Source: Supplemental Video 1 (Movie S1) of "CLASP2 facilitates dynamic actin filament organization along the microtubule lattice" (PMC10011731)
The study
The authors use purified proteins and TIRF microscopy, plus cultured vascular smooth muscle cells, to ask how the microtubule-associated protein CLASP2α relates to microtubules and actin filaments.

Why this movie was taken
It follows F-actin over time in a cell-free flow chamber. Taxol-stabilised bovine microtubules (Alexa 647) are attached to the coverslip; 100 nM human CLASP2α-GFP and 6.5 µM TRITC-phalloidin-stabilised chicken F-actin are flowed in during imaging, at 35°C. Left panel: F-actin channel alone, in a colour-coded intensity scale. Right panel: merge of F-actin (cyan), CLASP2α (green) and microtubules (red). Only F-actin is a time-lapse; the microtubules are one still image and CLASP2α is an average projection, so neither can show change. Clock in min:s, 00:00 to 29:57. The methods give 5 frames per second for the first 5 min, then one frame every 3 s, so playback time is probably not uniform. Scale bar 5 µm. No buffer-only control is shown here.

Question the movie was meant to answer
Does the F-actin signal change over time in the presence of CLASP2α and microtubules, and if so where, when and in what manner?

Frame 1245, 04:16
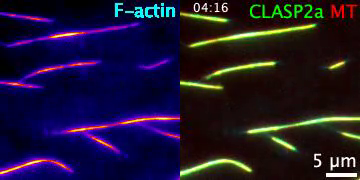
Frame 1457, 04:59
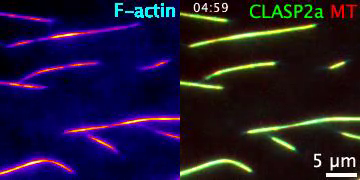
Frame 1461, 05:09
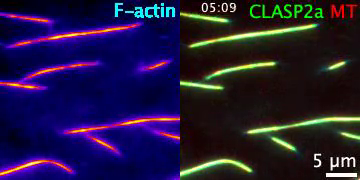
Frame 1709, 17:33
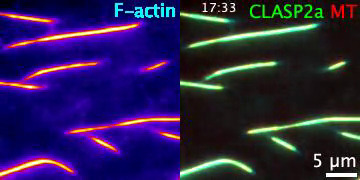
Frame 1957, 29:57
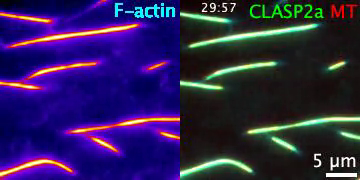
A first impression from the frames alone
Actin thickens on the microtubule lattice, but bridges and overhangs stay thin. Seen: the strand from the end of the top microtubule to the long upper one appears around 04:00 and is still faint at 29:57, while the lattice actin at both of its ends brightens to near the top of the display. Bright actin on the arched microtubule ends abruptly at the lattice tip, leaving only a short dim tail. Inference: if CLASP2α from solution bundled actin to actin efficiently, bridges and overhangs should also recruit partners over about 26 min. Their failure to thicken suggests that extra filaments need microtubule-bound CLASP2α, so the thickening may be filling of the lattice surface rather than open-ended bundling. This bears on a point the notes leave open. Caveat: a strand held above the glass is dimmed by the TIRF field, and many free ends could swing out of it.

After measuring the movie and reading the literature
Actin bridges look thin, but imaging cannot prove it
Actin strands running off microtubules stay much dimmer than the actin on the microtubules in 8 of 9 cases, but they brighten by similar proportions and one flickers to several filaments' brightness, so the movie cannot show that they fail to thicken; the paper's own test without microtubules is what shows that CLASP2 does not readily bundle actin.

What cannot be settled comes first. The first reader inferred that actin bridges fail to recruit partners because recruitment needs microtubule-bound CLASP2α. That needs filament number on the bridges, independent of height, and CLASP2α imaged there. Neither is available. The growth test that could be run went against the inference: after 5:09, off-lattice structures grew 0.64- to 2.09-fold and lattice segments 0.85- to 1.40-fold, overlapping completely. From just before the splice to the end, the strand grew 2.7-fold, like the two microtubules it joins (1.9- to 3.0-fold). A dimmed copy of the lattice would behave the same way.

What is seen is a difference in level. Landing steps on the lattice gave a ruler of about 13 units. At the end, 8 of 9 off-lattice structures read 7-28 units, and 7 of 7 lattice segments 107-170. The strand between the top and long microtubules appears near frame 1173 and holds at 15.5 units from 1501 to 1957, about one landing step. In absolute units 8 of 8 fixed off-lattice structures gained less than 10, against 12-46 for 6 of 7 lattice segments, one of which fell. But 4 of 7 lattice segments had essentially stopped rising by frame 1561, so much of the 'failure over 26 minutes' is shared by the lattice.

One of nine structures contradicts the title. A strand at upper right, where the still image shows no microtubule, reaches 104 units, five to eight landing steps, then falls eight-fold in twelve seconds. Such flicker suggests movement through the evanescent field; several filaments or an actin-coated free microtubule could both explain the peaks. The splice at 4:59/5:09 also changes all levels unevenly, where the Methods place a new imaging regime.

In Movie S2, under different conditions, one of three bridges is flat and two rise as they form; two lattice regions rise and one is flat.

The source paper answers the biology better. CLASP2α with F-actin and no microtubules gave bundles in 3% of fields, against 68% for fascin; CLASP2α-GFP was not visible on actin filaments. The authors conclude that accumulation is not bundling by CLASP2α and propose filling of the microtubule perimeter. I found no bridge intensity there. Gas2L1, confined to microtubule-actin overlaps, is the nearest outside precedent.

Verdict: dimness confirmed in 8 of 9 structures of one field, failure to thicken not demonstrated, mechanism already the authors' conclusion. Epifluorescence with live microtubule and CLASP2α channels would decide.

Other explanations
1. TIRF height or motion alone dims off-lattice actin that does thicken like the lattice: about 17%. For: relative growth is the same on and off lattice, and the upper-right strand changes 8-fold in 12 s. Against: Fig S1D and Rebuttal Fig 3A. The movie cannot exclude it.
2. Actin bundles off the lattice under these conditions (6.5 µM F-actin, 35°C, 30 min): about 10%. For: upper-right strand, 1 of 9. Against: Fig S1D, although at 1 µM F-actin, room temperature, 10 min. That strand could instead be a free actin-coated microtubule absent from the single still image, or a bundle formed beforehand.
3. Display ceiling, splice or bleaching create the contrast: about 3%. They distort ratios but cannot explain a lattice roughly ten times brighter than the strand.

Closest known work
Nearest: PMC10011731 (source, opened): the same conclusion from a direct test. What is left as new is only the measurement that bridges and tails are dim, which does not discriminate between explanations.
PMC6831992 (passages opened): Gas2L1 localises only at microtubule-actin overlaps, and actin disperses when Gas2L1 and the microtubule vanish; differs in that Gas2L1 also enhances actin bundling without microtubules there, in methylcellulose.
PMC12402178 (passages opened): anillin recruits several actin filaments to one microtubule, protofilament binding or stacking left open; anillin bundles actin.
PMC4421749 (passages opened): tau aligns actin on microtubules and bundles actin; notes that single filaments hardly stay in the TIRF field unless microtubule-bound or bundled.

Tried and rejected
My first draft read the flat strand after 5:09 as support for lattice-limited recruitment; rejected as a discriminating test once relative growth was compared. Single gain change at the splice: rejected, dim pixels rise and the brightest fall. Perpendicular profiles failed (neighbouring lattice in the background window) for the long right tail, which is left out, and the lower-right bridge, re-measured by column ridge (16.0, 21.7, 14.0). A fixed line missed the moving upper-right strand, re-measured by line search with a blank control. CLASP2α on off-lattice actin: untestable, the projection is static and partly under the label.

